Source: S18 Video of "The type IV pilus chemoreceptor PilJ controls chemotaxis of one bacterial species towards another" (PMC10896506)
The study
The authors delete or alter genes of the Pil-Chp system, a putative chemosensory system linked to type IV pili, in the bacterium Pseudomonas aeruginosa. They film single cells on a surface, alone or with Staphylococcus aureus, whose secreted peptides form gradients. Type IV pili extend, attach and retract, pulling cells along a surface (twitching).

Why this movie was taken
It shows a P. aeruginosa double mutant in coculture with wild type S. aureus. One change removes the predicted periplasmic ligand binding domains of PilJ (residues 39-303), leaving its transmembrane and cytoplasmic parts; the other deletes flgK, the flagellar hook gene, so flagella cannot drive movement. P. aeruginosa cells are rods and S. aureus cells are cocci; the frames carry no species labels. Single panel, phase contrast, 100x objective, no fluorescent marker; cells lie between a glass coverslip and an agarose pad. Images were taken every 1 s and every 40th is shown, so 40 s per movie frame. The printed clock runs from 2:00:00 to 5:00:00 (h:min:s after inoculation). Scale bar 10 µm.

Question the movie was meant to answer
How do P. aeruginosa cells with this altered PilJ and no flagellar hook behave over time near S. aureus, and does their position or movement bear any relation to it?

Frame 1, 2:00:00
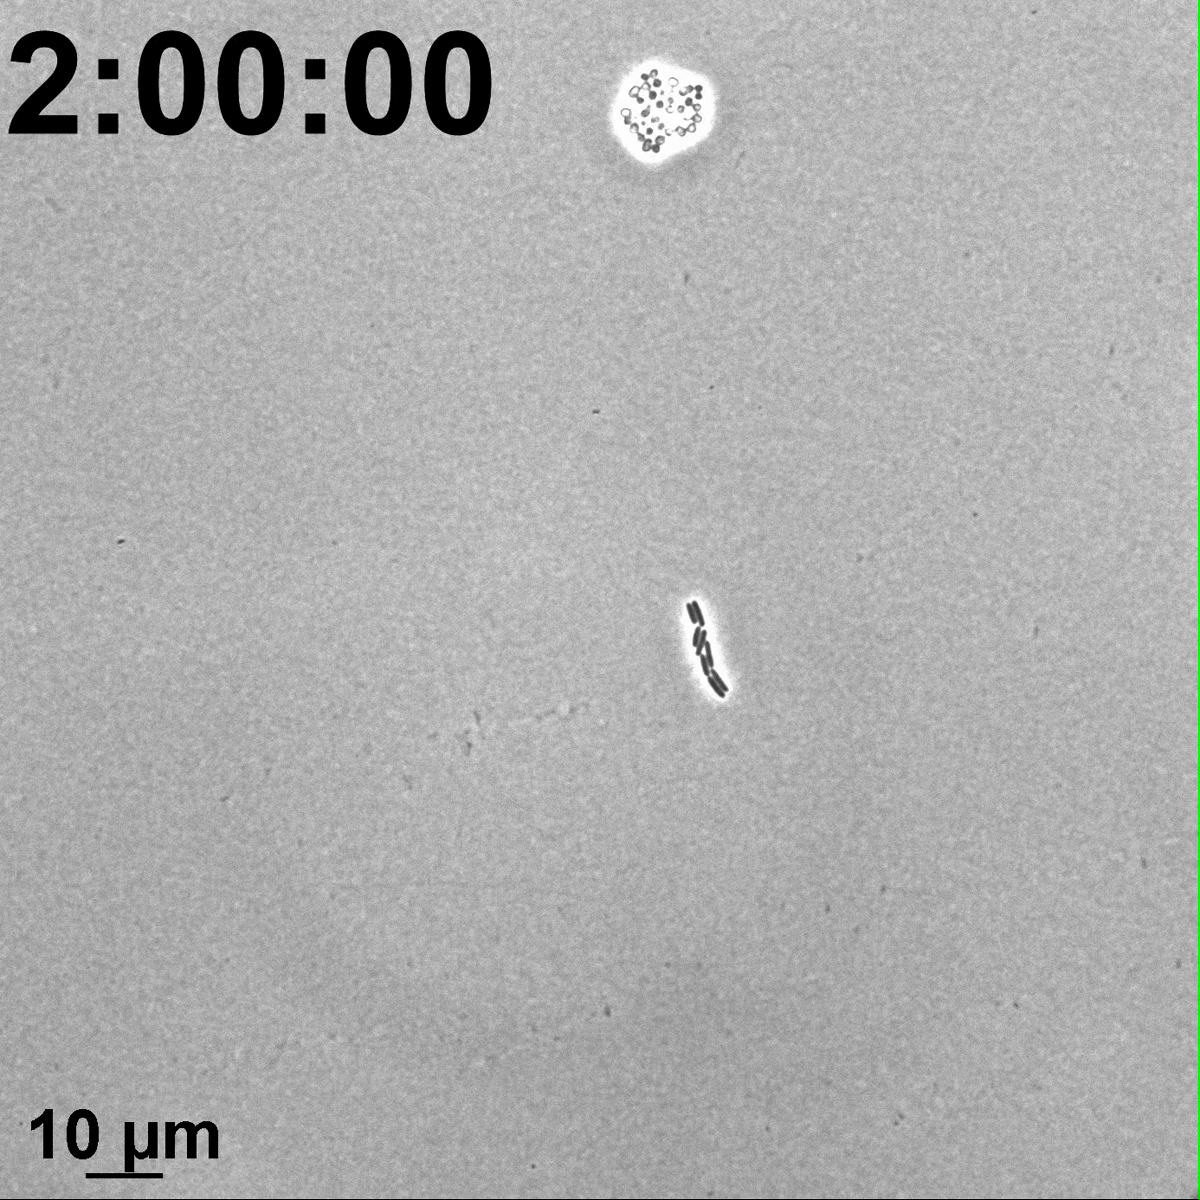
Two species share a thin layer between glass and agarose: a compact cluster of cocci, evidently *S. aureus*, and, roughly 55-60 µm away, a small group of rods, evidently *P. aeruginosa*. *S. aureus* secretes peptides that should diffuse through the agarose and form a gradient falling away from the cluster, although phase contrast cannot show it. In *P. aeruginosa*, type IV pili at the poles extend, grip the surface and retract, dragging the cell along. PilJ, the receptor-like protein of the Pil-Chp system, is thought to pass signals through the kinase ChpA to response regulators that control pilus extension and retraction, and to raise cAMP, which promotes pilus production. These rods keep PilJ's membrane and cytoplasmic parts but lack its periplasmic sensing domains, and without the flagellar hook any active travel should depend on pili. The test is whether they can still twitch, and whether they can still bias that movement toward *S. aureus*.

At two hours, about eight rods lie touching in a short file, often in side-by-side pairs. They are probably sisters from a few divisions that have not yet dispersed. No rod has left the group or lies near the cocci, but a single frame cannot say whether their pili are active.

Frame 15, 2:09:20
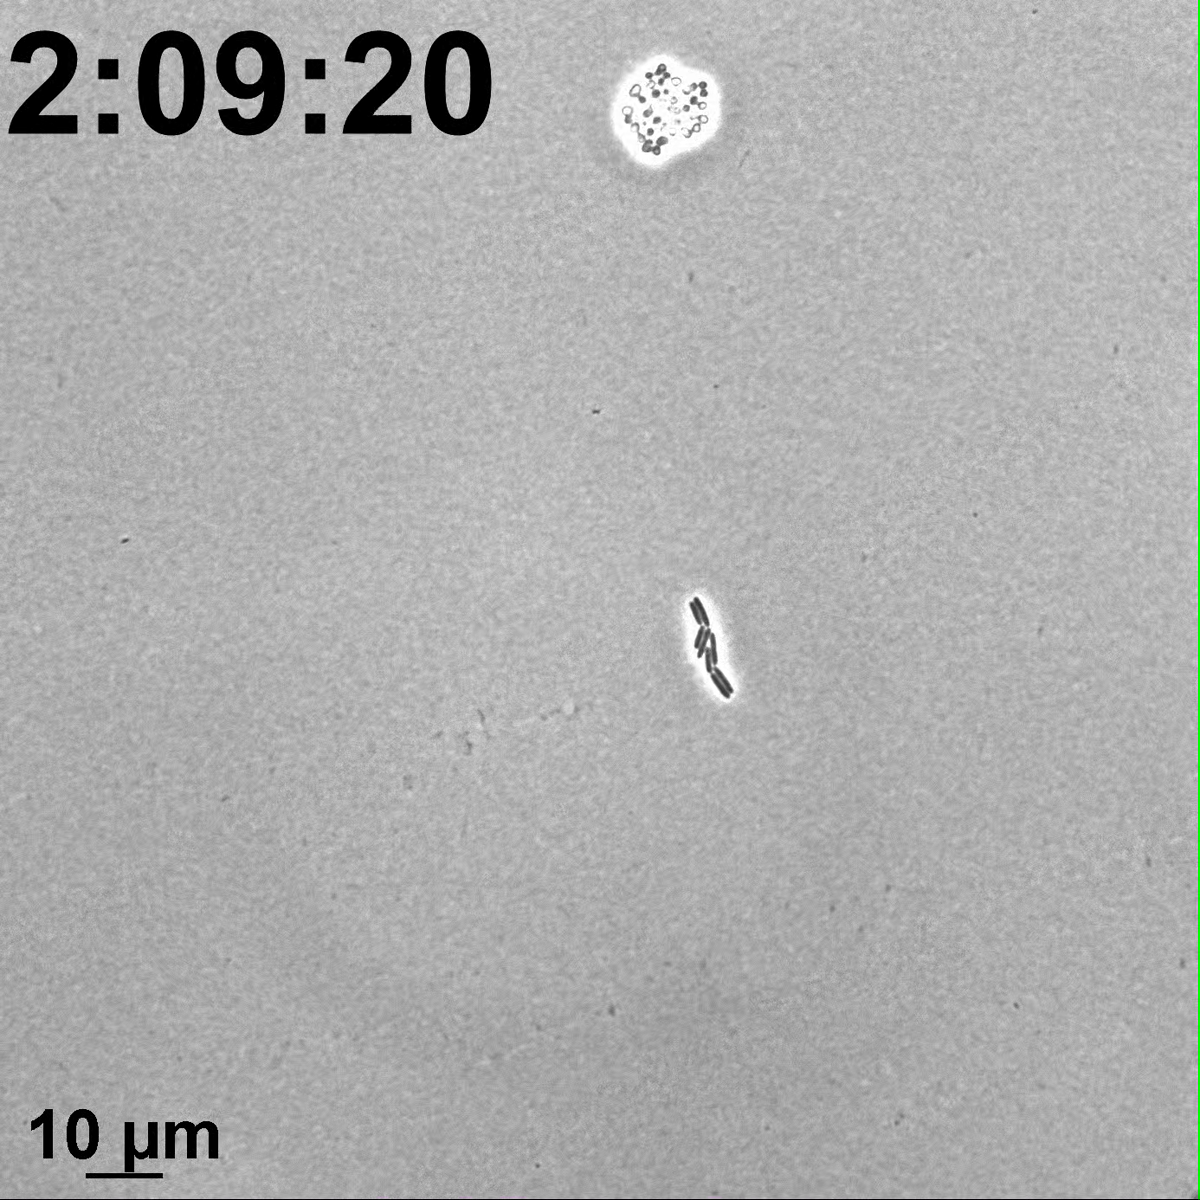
The *P. aeruginosa* rods are growing but not yet travelling. Over nine minutes the individual cells become visibly longer, while the whole file lengthens by only about a micrometre because the middle rods now overlap more, side by side. Elongating rods that stay stuck to their sisters push on one another, and slippage under that pressure would be enough to explain the rearrangement. Weak pilus pulling could contribute, but no rod makes a separate excursion or reverses in the sampled frames. The group's slight sideways shift is shared by specks on the surface, so it is stage or pad drift, not twitching.

The *S. aureus* cluster stays compact and spreads only slightly at its edges, probably through growth. The gap between the species is essentially unchanged, with no rod heading toward the cocci. This early stillness does not yet show a lost response: pilus activity may still be low, or the peptide signal weak, at this distance.

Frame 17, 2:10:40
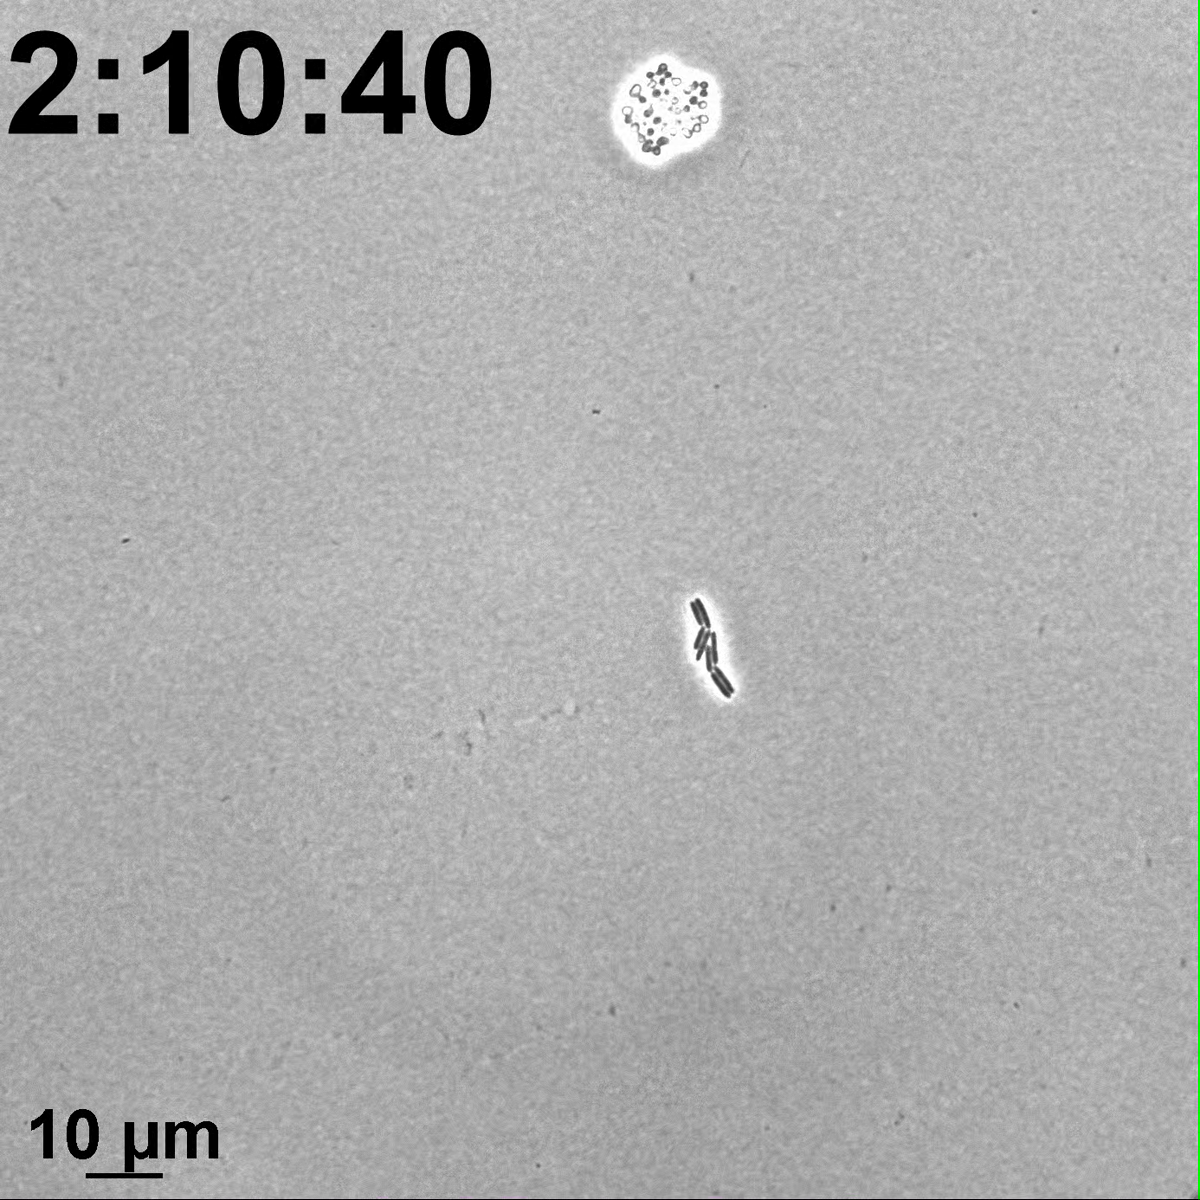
The *P. aeruginosa* rods remain bound together and do not travel over these 80 seconds. The end pairs hold their places, and the middle rods shift against each other by no more than a fraction of a cell width, too little to separate pilus tugging from jostling among growing sisters. Growth itself would barely show: if these cells double in roughly 30-40 minutes, each would lengthen by only about a tenth of a micrometre in this time.

Pilus-driven movement is a different matter. In other work, twitching *P. aeruginosa* can cover micrometres within a minute, so a rod pulling freely should have changed position visibly. Either the pili are rarely engaged at this stage, or contact with sisters resists their pull; the images cannot separate these. The *S. aureus* cluster is also unchanged, and no rod has moved toward it. With no excursions yet, directional bias cannot be judged.

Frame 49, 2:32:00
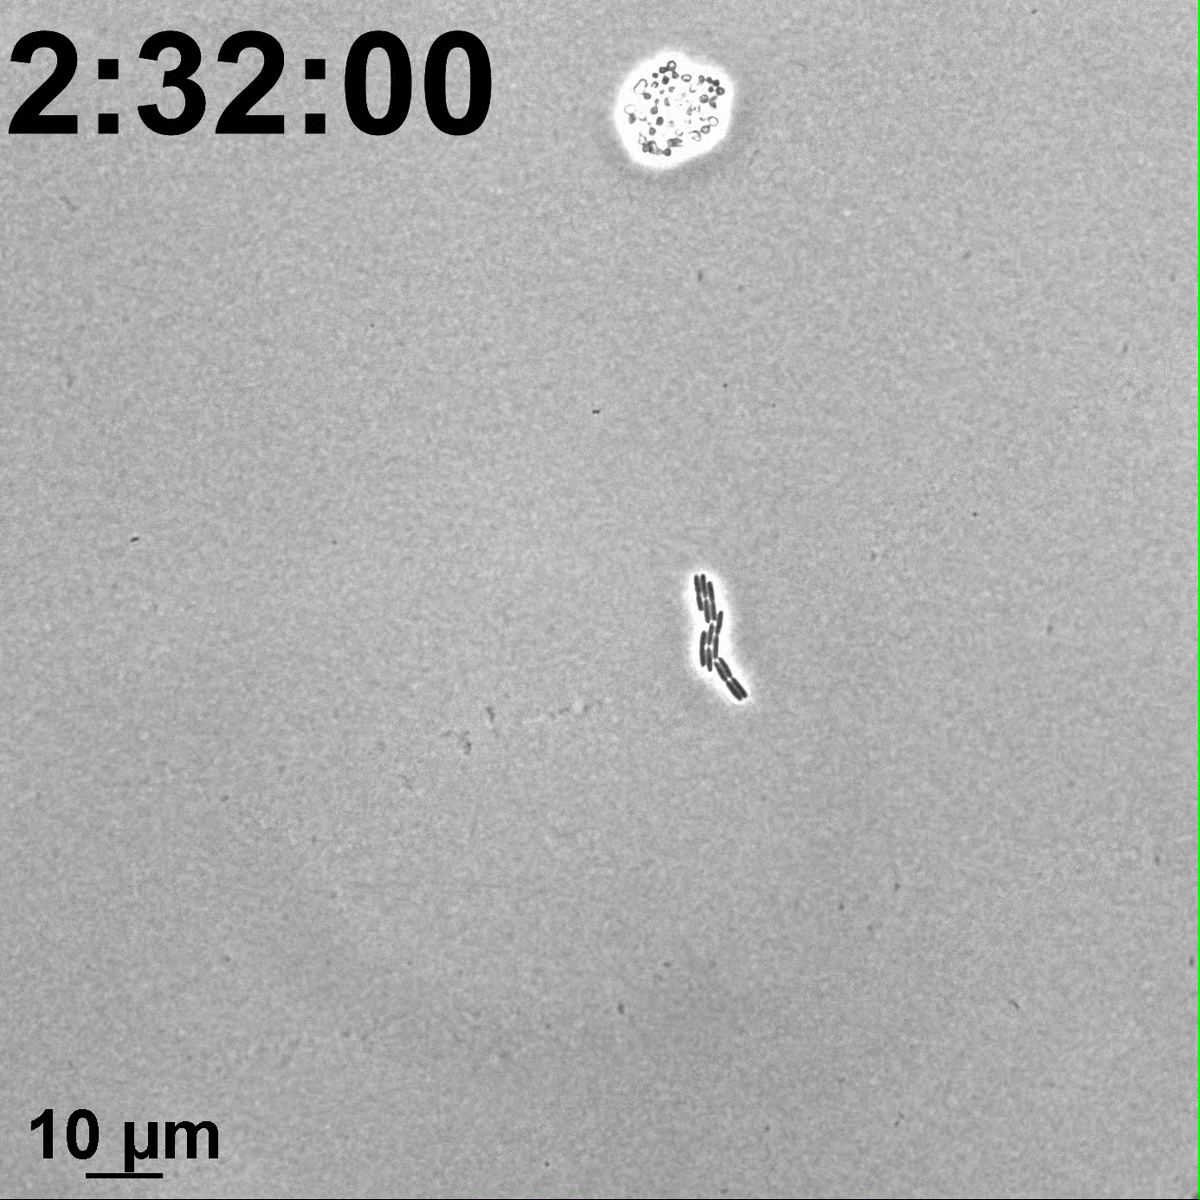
The *P. aeruginosa* group is now expanding by growth and division, with its rods still attached to one another. The file of rods lengthens from about 14 to 17-18 µm, and gaps marking new cell ends appear along it, so several rods have divided or nearly divided. In the first several minutes the middle rods settle more nearly parallel, and their pairing changes again later.

Most of the lengthening comes at the end facing *S. aureus*, which advances about 3 µm, much of it between 2:24:40 and 2:28:40. Growth over 21 minutes could supply that extra length, and the abrupt step probably reflects sisters slipping past one another as they elongate and divide. A brief pilus pull is also possible, but no rod separates or keeps travelling, so this small advance is not evidence of directed twitching.

The *S. aureus* cluster enlarges slightly as cocci multiply, so its peptide output is probably rising, yet more than 50 µm still separates the species.

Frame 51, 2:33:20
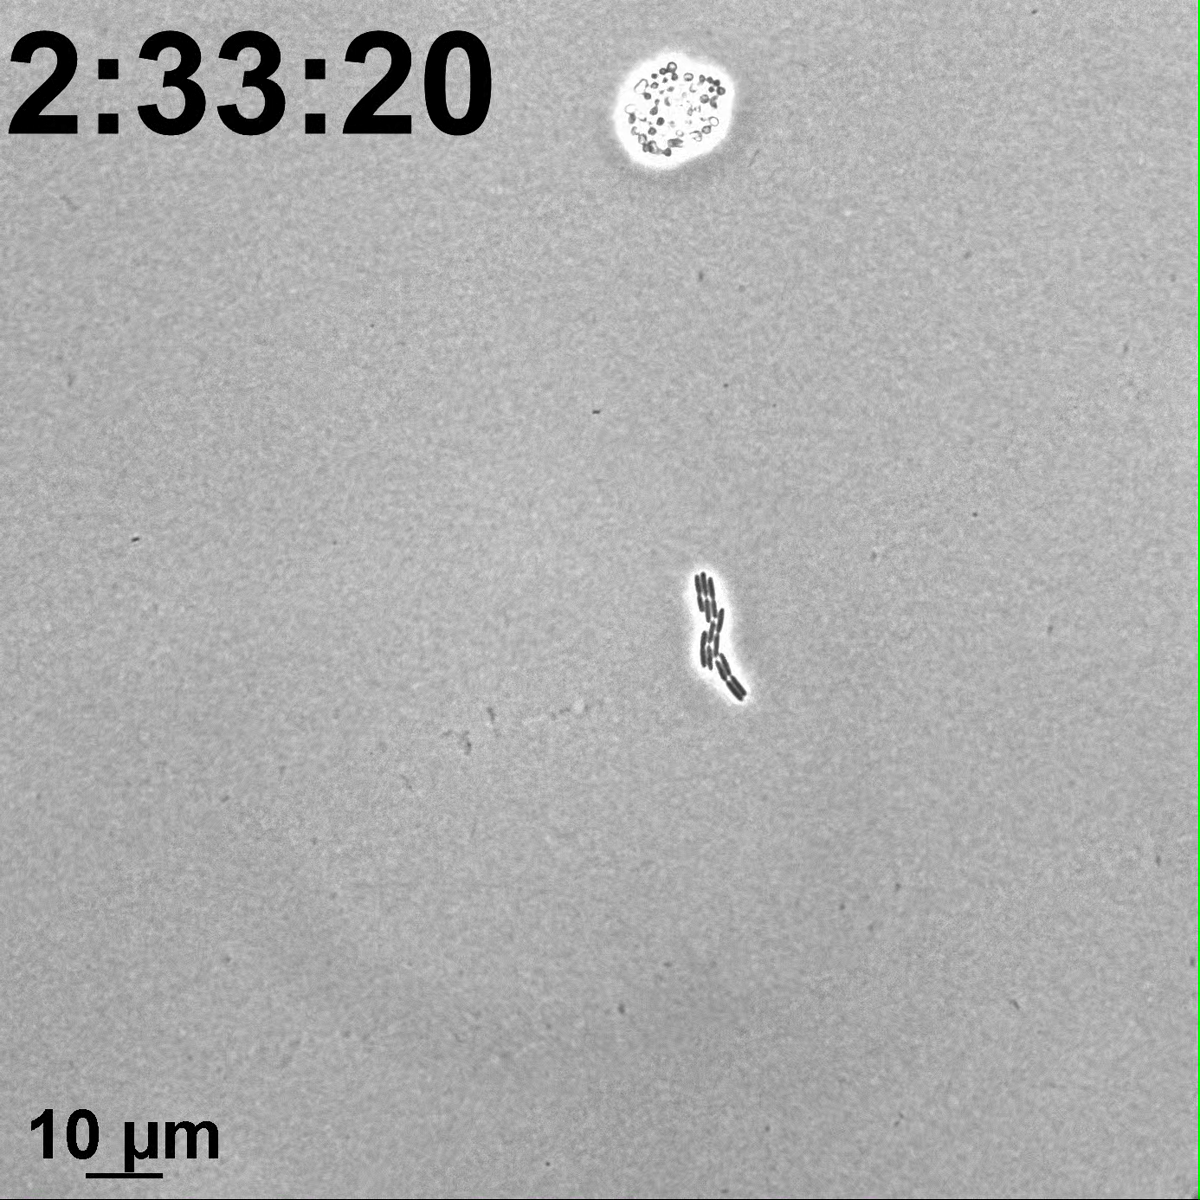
The *P. aeruginosa* rods stay together and make no clear journey over these 80 seconds. At the end facing *S. aureus*, the rods lie side by side and their tips shift by at most a few tenths of a micrometre. That is close to what can be resolved here, and growing sisters slipping along one another would be enough to produce it. The middle rods and the far pair keep their places, and no rod separates.

The roughly 3 µm advance seen earlier at this end therefore has not become sustained travel. This favours an episode of growth and slippage, although a pilus pull that began and stopped remains possible.

The *S. aureus* cluster is unchanged and still more than 50 µm away; its brief paling at 2:32:40 is whole-field overexposure, not lysis. Without excursions, the movie still cannot show whether the altered PilJ affects direction or whether pili are simply doing little at this stage.

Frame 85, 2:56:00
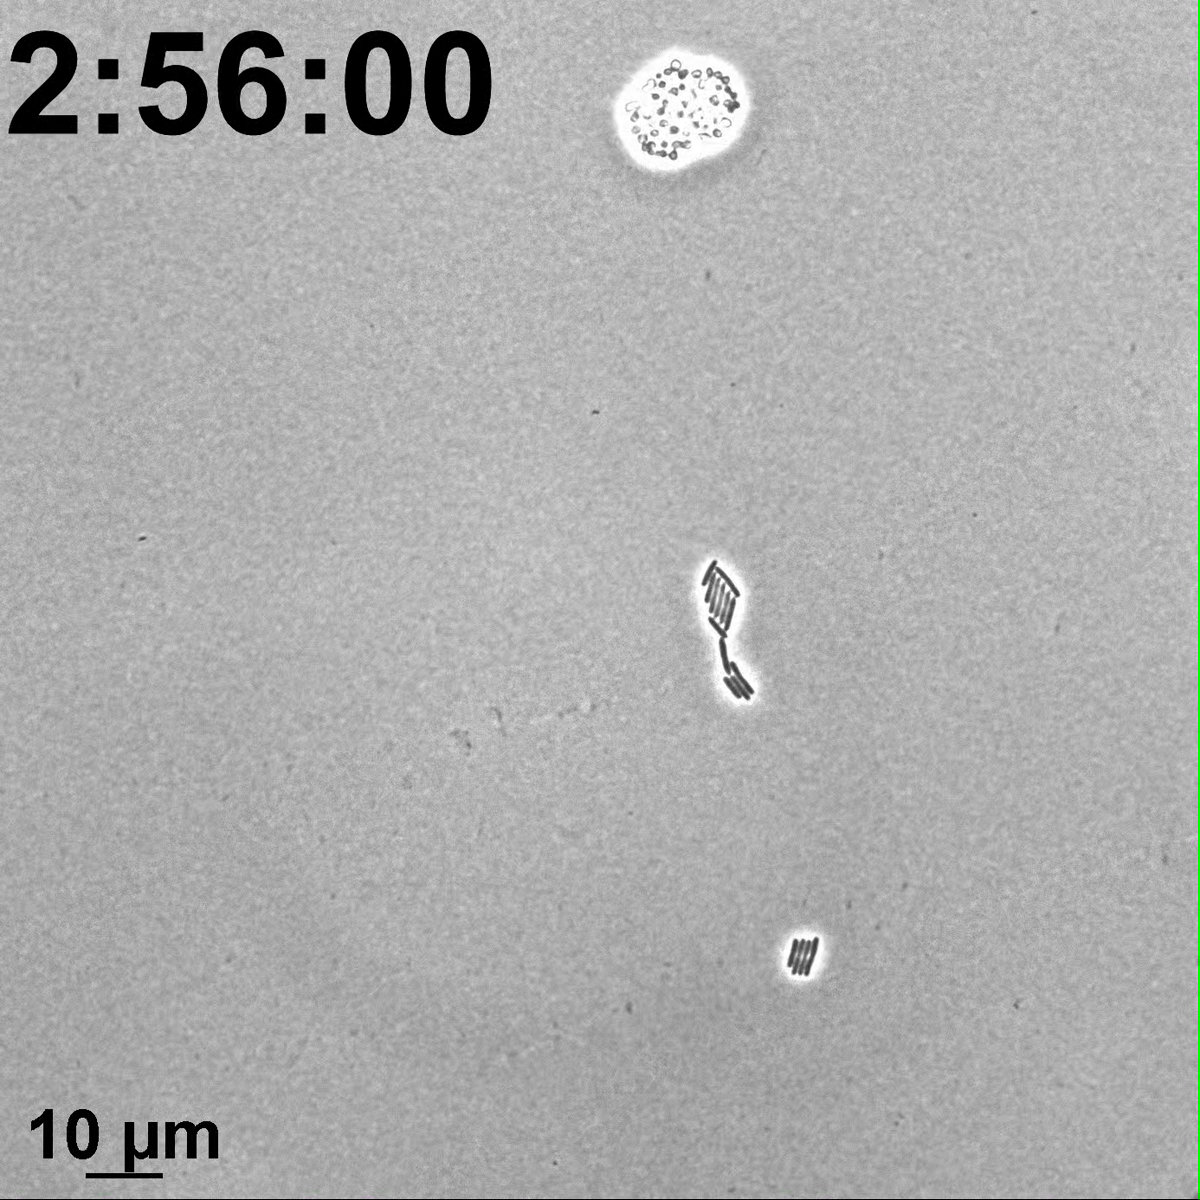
The *P. aeruginosa* mutant can travel: a small raft of about four side-by-side rods pulls free from its sisters and heads away from *S. aureus*. The far end of the file stretches outward by 2:44:40, and the raft has almost parted by 2:48:40. It then covers about 20 µm by 2:52:00, but only about 8 µm in the next four minutes, ending more than 30 µm from its siblings.

Growth cannot push a detached raft that far, and the remaining rods and surface specks do not move with it, which argues against drift or flow. With flagellar propulsion disabled, retracting pili are the likely motor, so this altered PilJ still permits twitching, at least in groups.

The rods nearest *S. aureus* stack into a near-parallel block and gain only 1-2 µm, consistent with growth and slippage. The *S. aureus* cluster keeps enlarging. One excursion away from it gives no support for attraction, but cannot distinguish random direction from repulsion.

